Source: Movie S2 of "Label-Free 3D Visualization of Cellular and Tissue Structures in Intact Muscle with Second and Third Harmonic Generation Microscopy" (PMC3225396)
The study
The authors use second and third harmonic generation (SHG, THG) microscopy, without dyes or fluorescent proteins, to find out which structures can be seen in 3D in mouse muscle.

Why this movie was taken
To observe unlabelled leukocytes in freshly explanted, unfixed cremaster muscle from male C57BL/6 mice. For leukocyte motility the tissue was kept in Hank's Balanced Salt Solution at physiological temperature. Cyan is forward THG, which arises at refractive index changes such as cell and nuclear borders and is enhanced by absorbers such as haemoglobin; red is forward SHG, which in such tissue comes mostly from collagen fibres and striated muscle myosin. One panel shows a 3D rendering of an image stack in a white frame; in part of the movie the rendered stack is turned to give a side view, so not every change on screen is a change in the tissue. Observation covers 385 s; no clock is printed. White scale bar 20 µm; the yellow bar at lower right is not explained.

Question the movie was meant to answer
What do the unlabelled leukocytes do over the observation period, and where do they lie in the depth of the sample?

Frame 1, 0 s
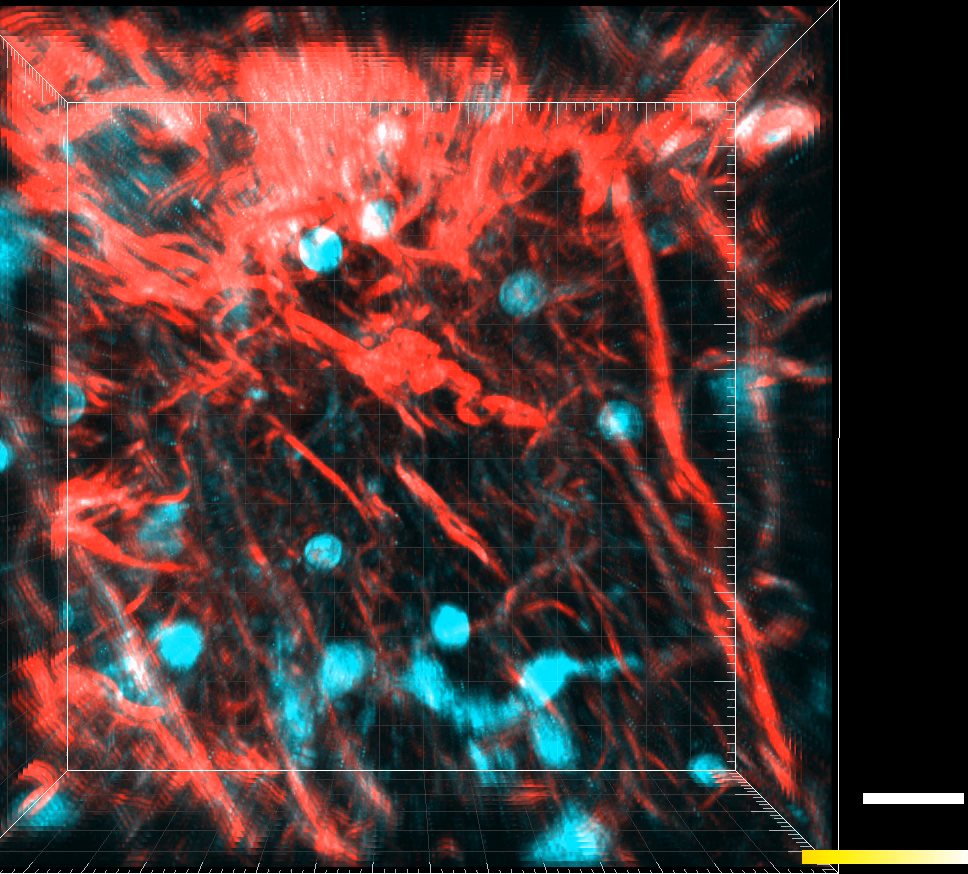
The cremaster is a thin sheet of muscle wrapped in loose connective tissue, where leukocytes that have left the blood patrol among collagen fibres. In other tissues they crawl in an amoeboid way: actin pushes out a leading edge, myosin contracts the rear, and the cell squeezes through gaps in the matrix. This explant is warm and unfixed, so resident cells can still move, although blood flow has stopped and excision itself may act as an injury signal. The experiment asks whether such cells can be followed without labels, and at what depth they lie.

Here, SHG shows an uneven matrix, with dense, wavy bundles on one side and sparser, straighter strands elsewhere, most likely collagen because no clear sarcomere banding appears. Scattered among them, THG picks out round cells about 8–9 µm across, a size that fits rounded leukocytes. Several have a bright rim and mottled interior, consistent with membrane, nuclear and granule borders; others are uniformly bright. The elongated, branching THG structures could be spread or polarised cells, or haemoglobin-containing red cells in a small vessel. Shape alone cannot settle identity, and one view shows neither motility nor depth.

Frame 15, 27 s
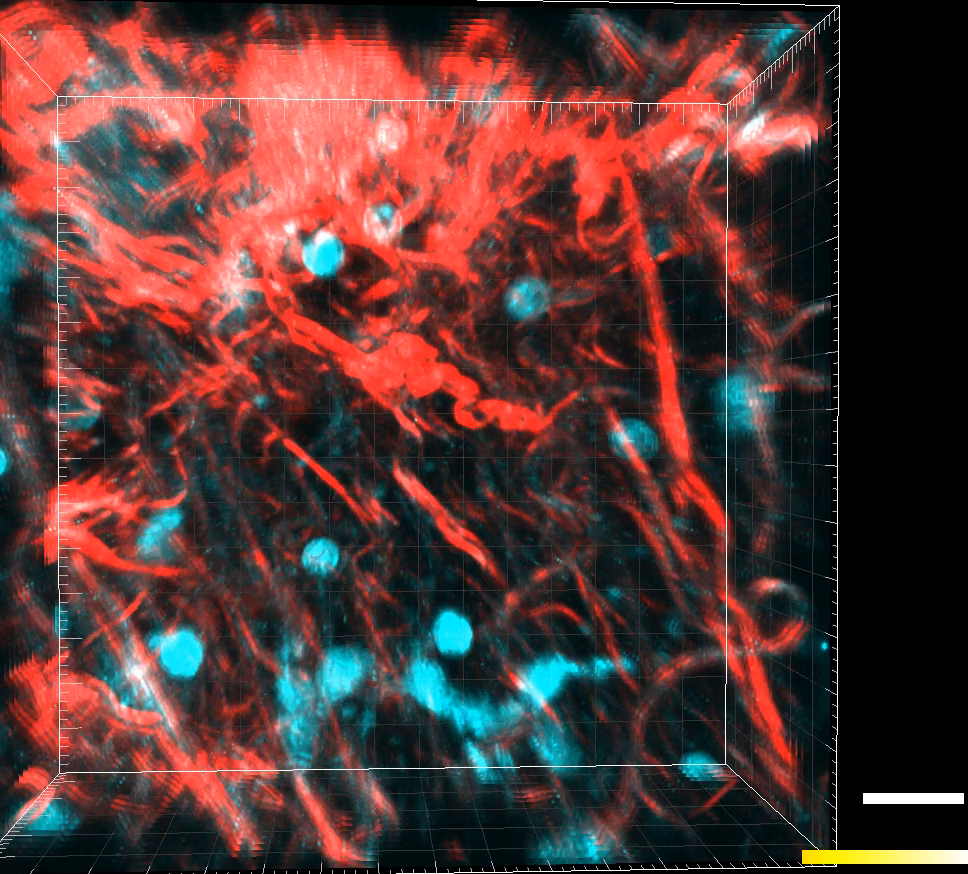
Most of the round cells keep their places among the collagen strands, so there is no general migration in this stretch. The exception is a round cell near the long straight fibre, which shifts roughly 2–3 µm relative to other round cells and ends up against a thin strand. It starts before the view begins to tilt. That would suit the start of amoeboid crawling, but no leading edge or rear is visible. The tissue changes in jumps every two or three frames and is unchanged in between, so each image stack is probably shown several times and playback time gives no true speed. The cell beside the forked collagen looks more elongated, and another shows a small side bulge; these may be early polarisation or a bleb.

Passive explanations remain strong. Curled fibres come into view from one stack to the next while another round cell fades, and collagen cannot be assembled that fast. The warm explant is probably relaxing or drifting through the sampled depth, so different parts of cells and matrix are captured. The slight tilt does not yet resolve their depth.

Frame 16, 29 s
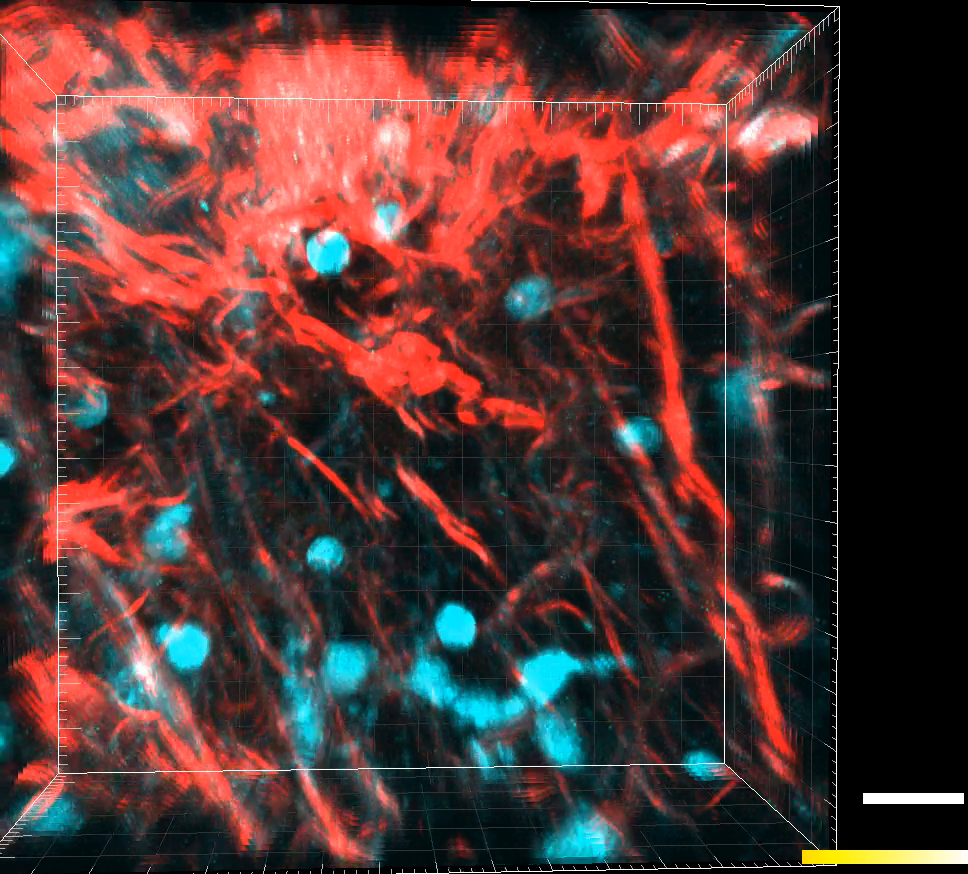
The tissue is mainly being carried along and resampled in depth, with no clear leukocyte crawling. Most round cells move about 1–2 µm in the same general direction, and nearby straight collagen strands shift with them, less so on the side with the long fibre. Cells and matrix shifting together point to slight sliding or relaxation of the explant rather than independent amoeboid migration. The change comes as one jump from one image stack to the next, the strongest so far, so it cannot be turned into a speed.

Resampling fits the rest: the curled fibre and one arm of the forked collagen fade while a round cell near the stack's edge becomes clearer. The cell beside the fork now looks two-lobed, which weakens the earlier idea that it was polarising; it may be two overlapping cells.

The branching THG structure, now largely free of the SHG strand that lay over it, reads as rounded bodies in a curved file. That favours several cells over one spread cell, perhaps blood cells held in a small vessel, although no vessel wall is visible. The view barely turned, so depth remains unresolved.

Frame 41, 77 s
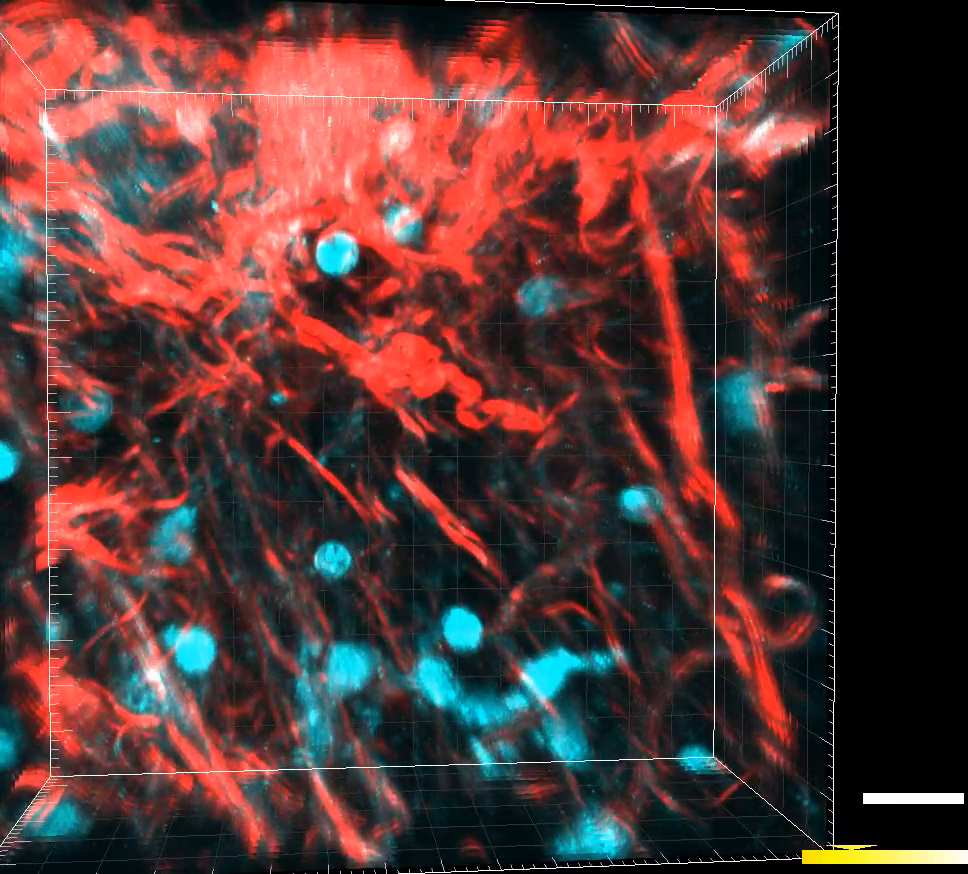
One leukocyte is now crawling through the matrix while its neighbours stay put. The round cell near the long straight fibre travels about 12 µm relative to other round cells between 29 and 77 s, advancing in the same direction in nearly every step and roughly along the thin strand it had met. The long fibre and nearby cells shift only 1–2 µm, so neither tissue drift nor the slight tilt explains it. This supports the 27 s suspicion of crawling. A marker now comes into view on the yellow bar and steps along as each new stack appears, so it probably counts stacks; without their real interval the speed is unknown.

As it moves, the cell turns from round and mottled to smaller and more compact, then oval with a bright part and a dimmer side. This fits a cell deforming between fibres, although a change in depth could also alter its outline. Persistent movement through loose matrix suits several leukocyte types, so identity is a guess. Actin-driven protrusion and rear contraction probably power it; neither is resolved.

The cells in the curved file stay together, consistent with confinement or immobility. Depth remains unsettled.

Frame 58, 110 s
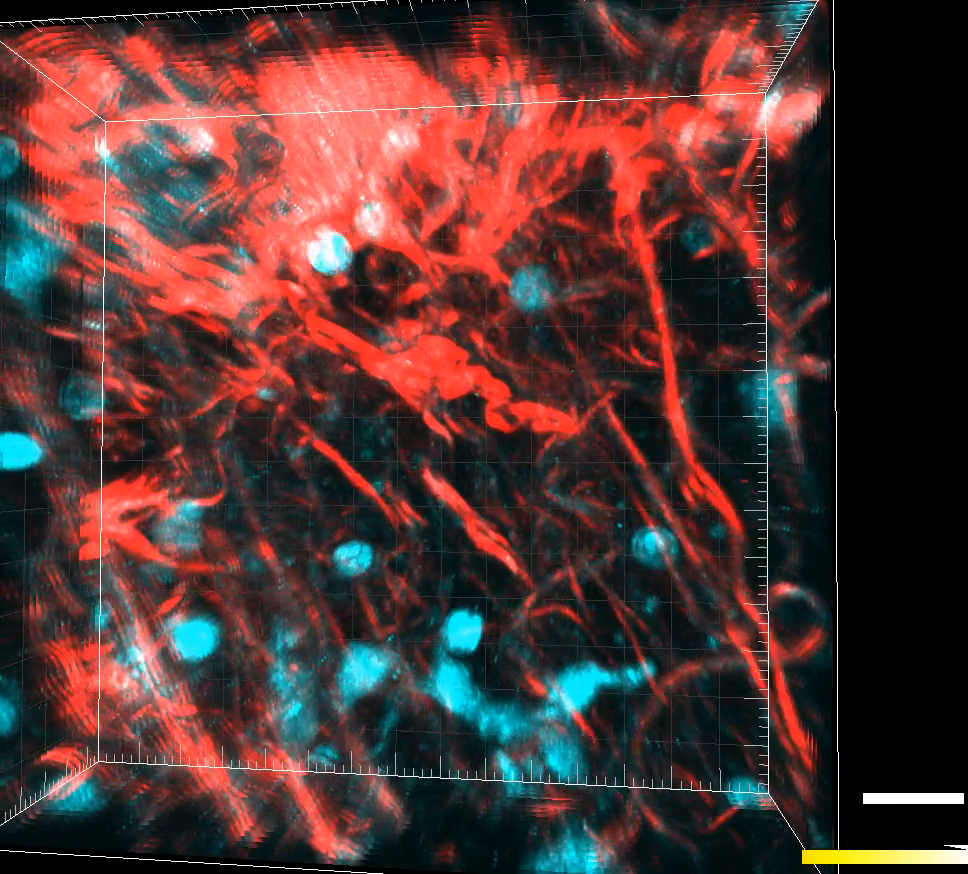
The crawling leukocyte goes on advancing until about 95 s, covering about 8 µm in four steps along the thin strand beside the long fibre, with nearby cells barely following. The last two steps, about 2.5 µm each, are the longest of the crawl. From about 79 s, while it is still advancing, the compact oval body becomes a round one of about 9 µm, with a brighter part and a visible rim. Its rounding therefore does not mark a stop; a shape change in a roomier gap or a change of depth would both fit. After 95 s the marker on the yellow bar stays at the last step and the picture changes only by turning, so one stack is being held on screen. The lack of movement after that is not a pause by the cell.

The other round cells show no clear crawling. Most late shifts and flattened outlines come from turning the stack, which starts to show relative depth. The forked collagen slides about 7 µm past the cell beside it, so they lie at different levels, not in contact as they appeared. The two round cells near the dense collagen also shift differently, so leukocytes occupy several depths within the matrix rather than one layer. Which of these is nearer the tissue surface is not yet clear.

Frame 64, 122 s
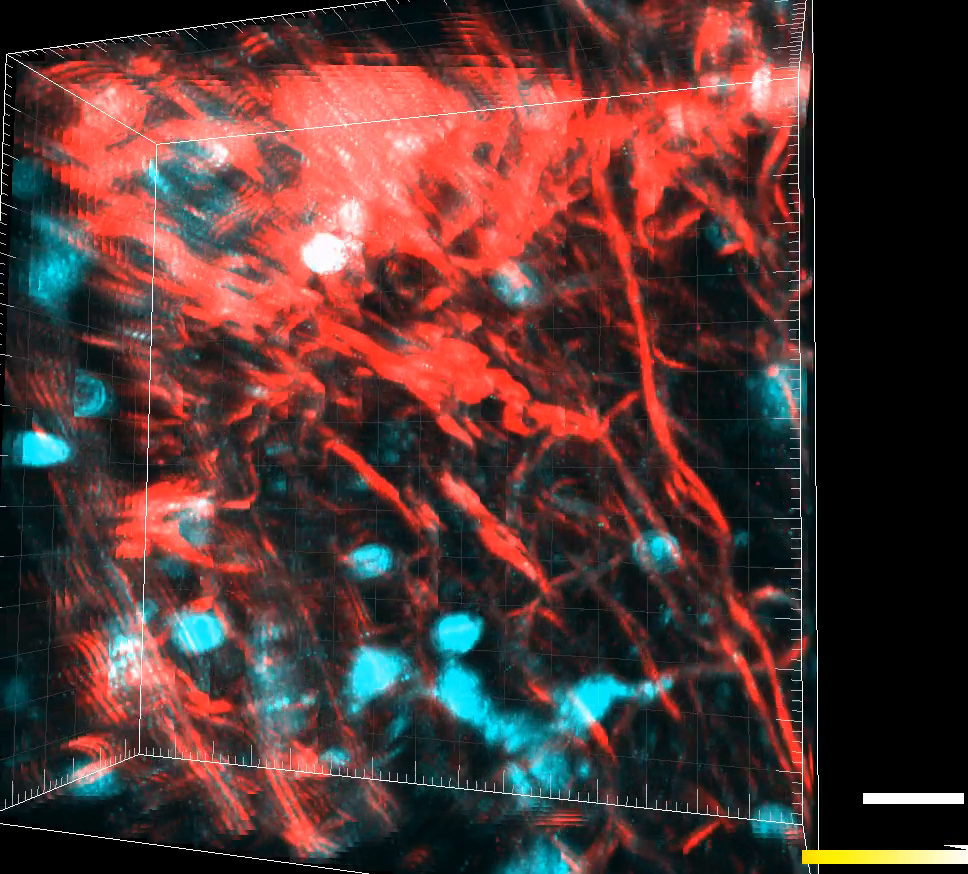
The leukocytes are seen here at a single held moment, and steady turning of the stack shows how they are layered through loose connective tissue. The marker on the yellow bar does not move and no cell changes except by rotation, so these 12 s say nothing about whether cells rest or crawl. The forked collagen slides another 4 µm or so past its neighbouring cell and now overlaps it, so the two lie at different levels. The compact cell next to the curved file shifts about 3 µm against it, so it probably lies at another depth too. Which side faces the tissue surface is not marked.

The former crawler keeps its round outline because the same stack is shown. The thin strand shifts past it, so its earlier contact with that strand, and guidance along it, are less certain than I suggested. The dense-collagen cell gains SHG signal only because fibres now overlap it in projection, and the flat-sided cells are cut by the stack boundary.

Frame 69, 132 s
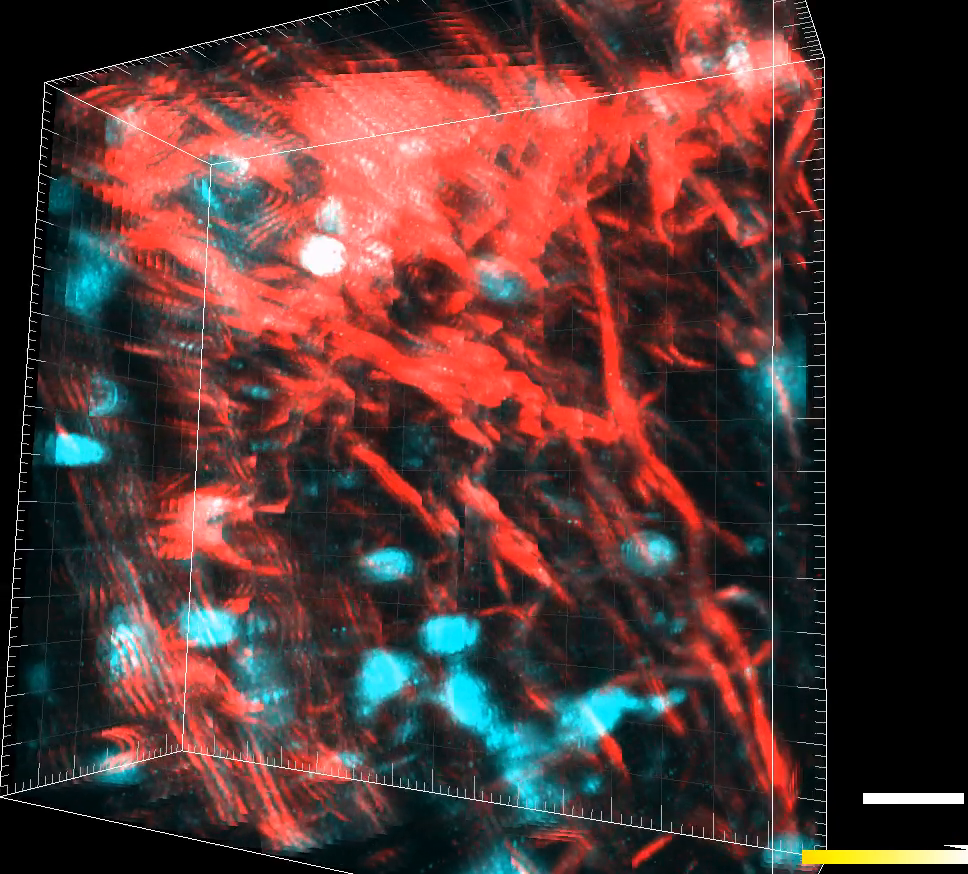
The leukocytes are still shown at the same held moment, so motility cannot be judged. The turning continues to separate cells that had appeared to touch, so they are spread through the connective tissue rather than lying in a single sheet. The long collagen fibre shifts about 6 µm and now crosses the end of the dense bundle, while the former crawler shifts only 1–2 µm. These structures therefore lie at different depths, and the fibre's apparent attachment to the bundle is only overlap. The compact cell slips another 3 µm or so against the curved file, whereas the file largely keeps its shape. That weakly favours a real chain of cells, possibly held in a small vessel.

The forked collagen slides about 4 µm further over its neighbouring cell and nearly hides it. Near and far frame edges on that side both move the same way, so only its displacement relative to its neighbour is informative. Fine stripes there may be optical-section steps rather than sarcomeres.

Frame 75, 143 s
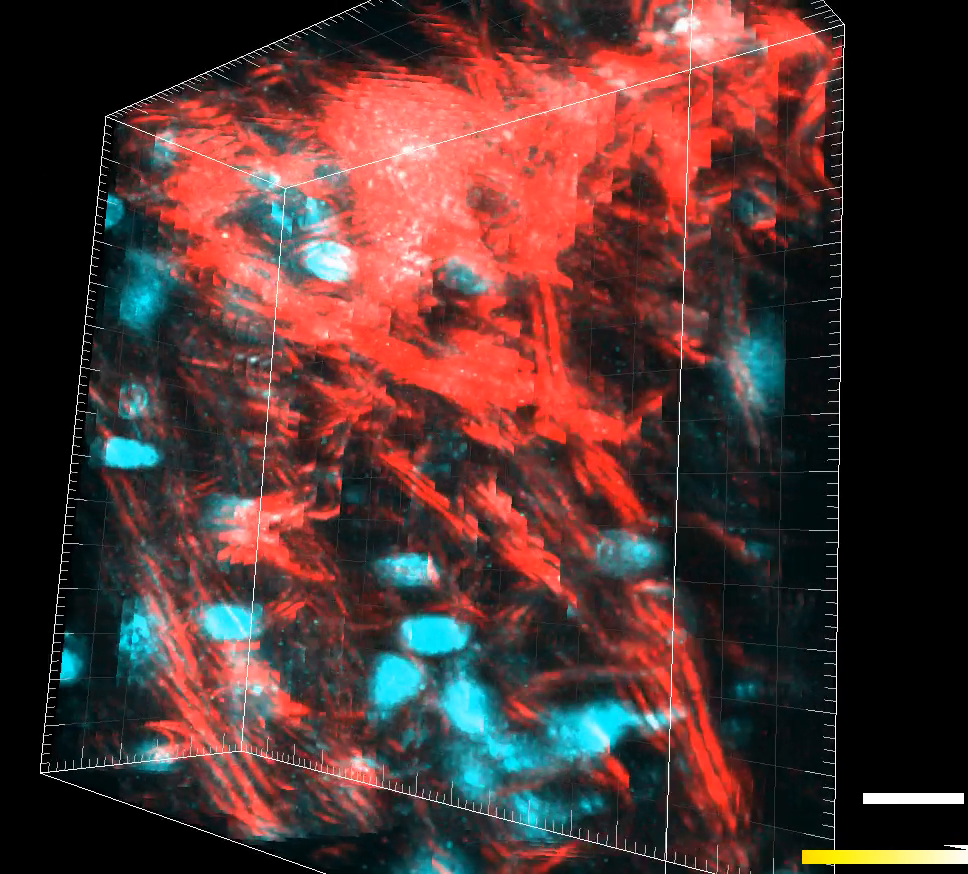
The leukocytes are again seen suspended at several levels among collagen fibres as the same held stack turns, and no new time point is shown. The long fibre shifts about 12 µm but the former crawler only about 4 µm, passing across its line. That cell looks dimmer and more oval, but others flatten too as the viewing angle changes, so this is projection of an axially blurred cell and not repolarisation.

The cell beside the forked collagen, almost hidden before, reappears at the fork's trailing side as the fork slides about 6 µm further. It is probably the same cell at another depth, neither held by those fibres nor newly arrived. The dense-collagen cell loses most of its overlying SHG, supporting the view that this signal came from fibres in the line of sight.

The compact cell slips about 5 µm against the nearest cell of the curved file. The file itself now opens into two strands, which weakens the idea of a single chain; a branched small vessel or separate cells at different depths would both fit.

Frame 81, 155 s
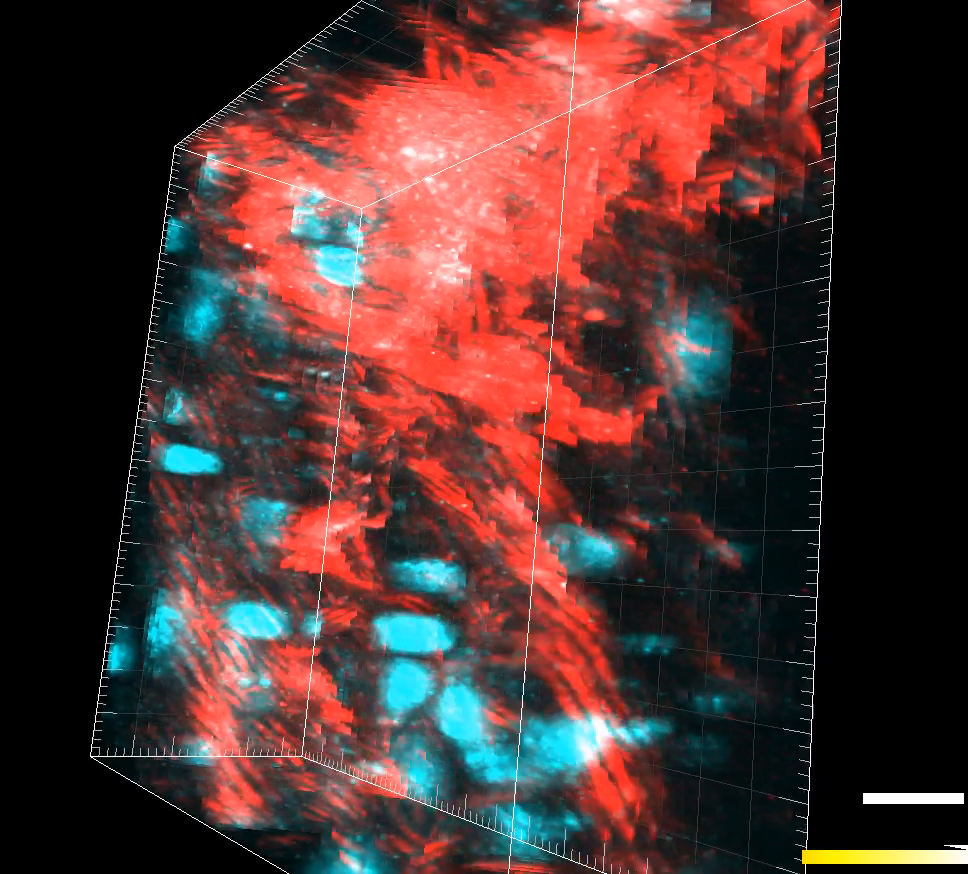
The leukocytes, still at the same held moment, are spread over several depths as the turning view approaches a side view. The compact cell and the mottled cell beside it move about 6 and 4 µm in opposite directions, smoothly throughout, so they are not neighbours within one layer. The forked collagen shifts about 8 µm more than its adjacent cell, leaving that cell clear of the fibres, while the deep-mottled cell at the dense collagen disappears behind SHG-rich matrix rather than leaving.

The former crawler shifts about 8 µm against 18 µm for the long fibre bundle. It shows a dim, rimmed portion beside a brighter one, as it did face-on, and because no time passes in the tissue this is not a new polarisation; partial masking by collagen may add to it. Several cells widen along the same direction, probably from poorer depth resolution rather than coordinated spreading.

The bundle now crosses the curved file, which stays largely continuous. That keeps a small vessel possible, but their overlap does not show contact.

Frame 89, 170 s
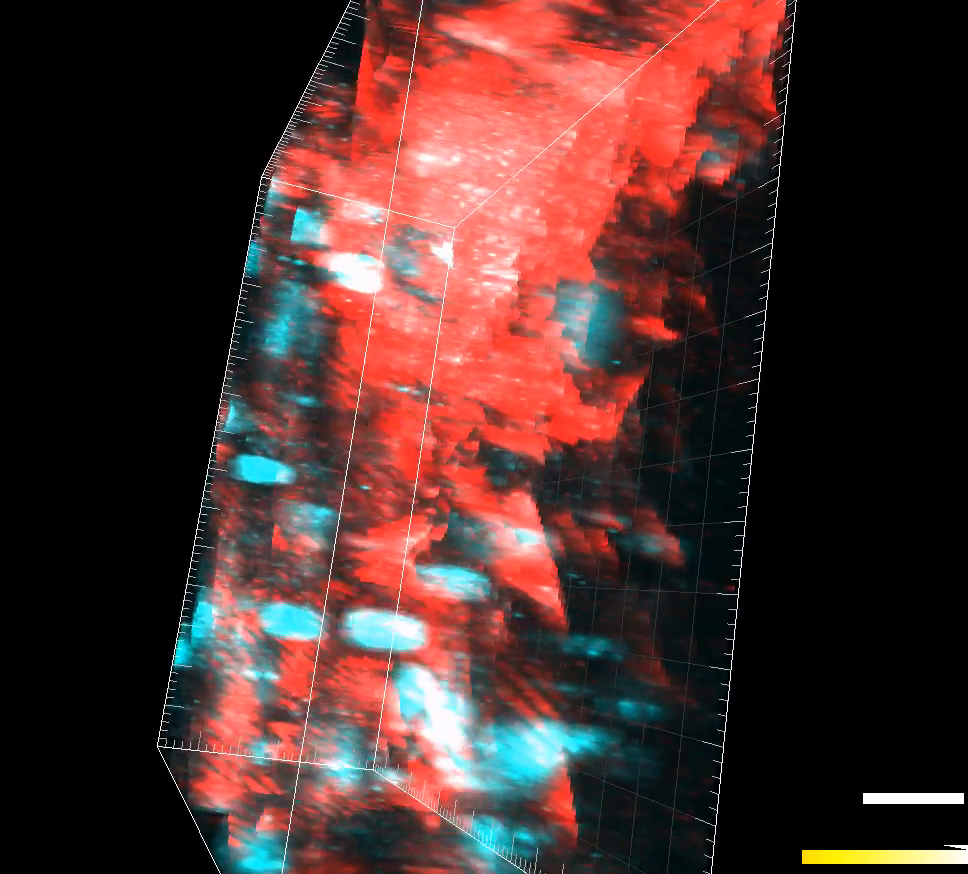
The leukocytes stay suspended at several levels of the connective tissue. All displacement here follows the steepening side view of a single held stack, so crawling cannot be judged. The compact cell and the mottled cell keep separating, moving about 5–6 µm each in opposite directions, while the oval cell beside the compact one closes in by roughly 12–14 µm. The former crawler slides behind or in front of an SHG sheet and is partly masked.

The collagen bundle sweeps along the curved file, its overlap passing from the branching end to the oblique cell, while the file moves only a few µm. This strengthens the reading that they lie at different depths and do not touch. The file's two nearest cells now merge in projection, which favours separate depths over a simple single-file vessel.

The cells now measure about 16 by 8 µm, long along the depth axis. Poorer axial resolution probably explains this, rather than polarisation.

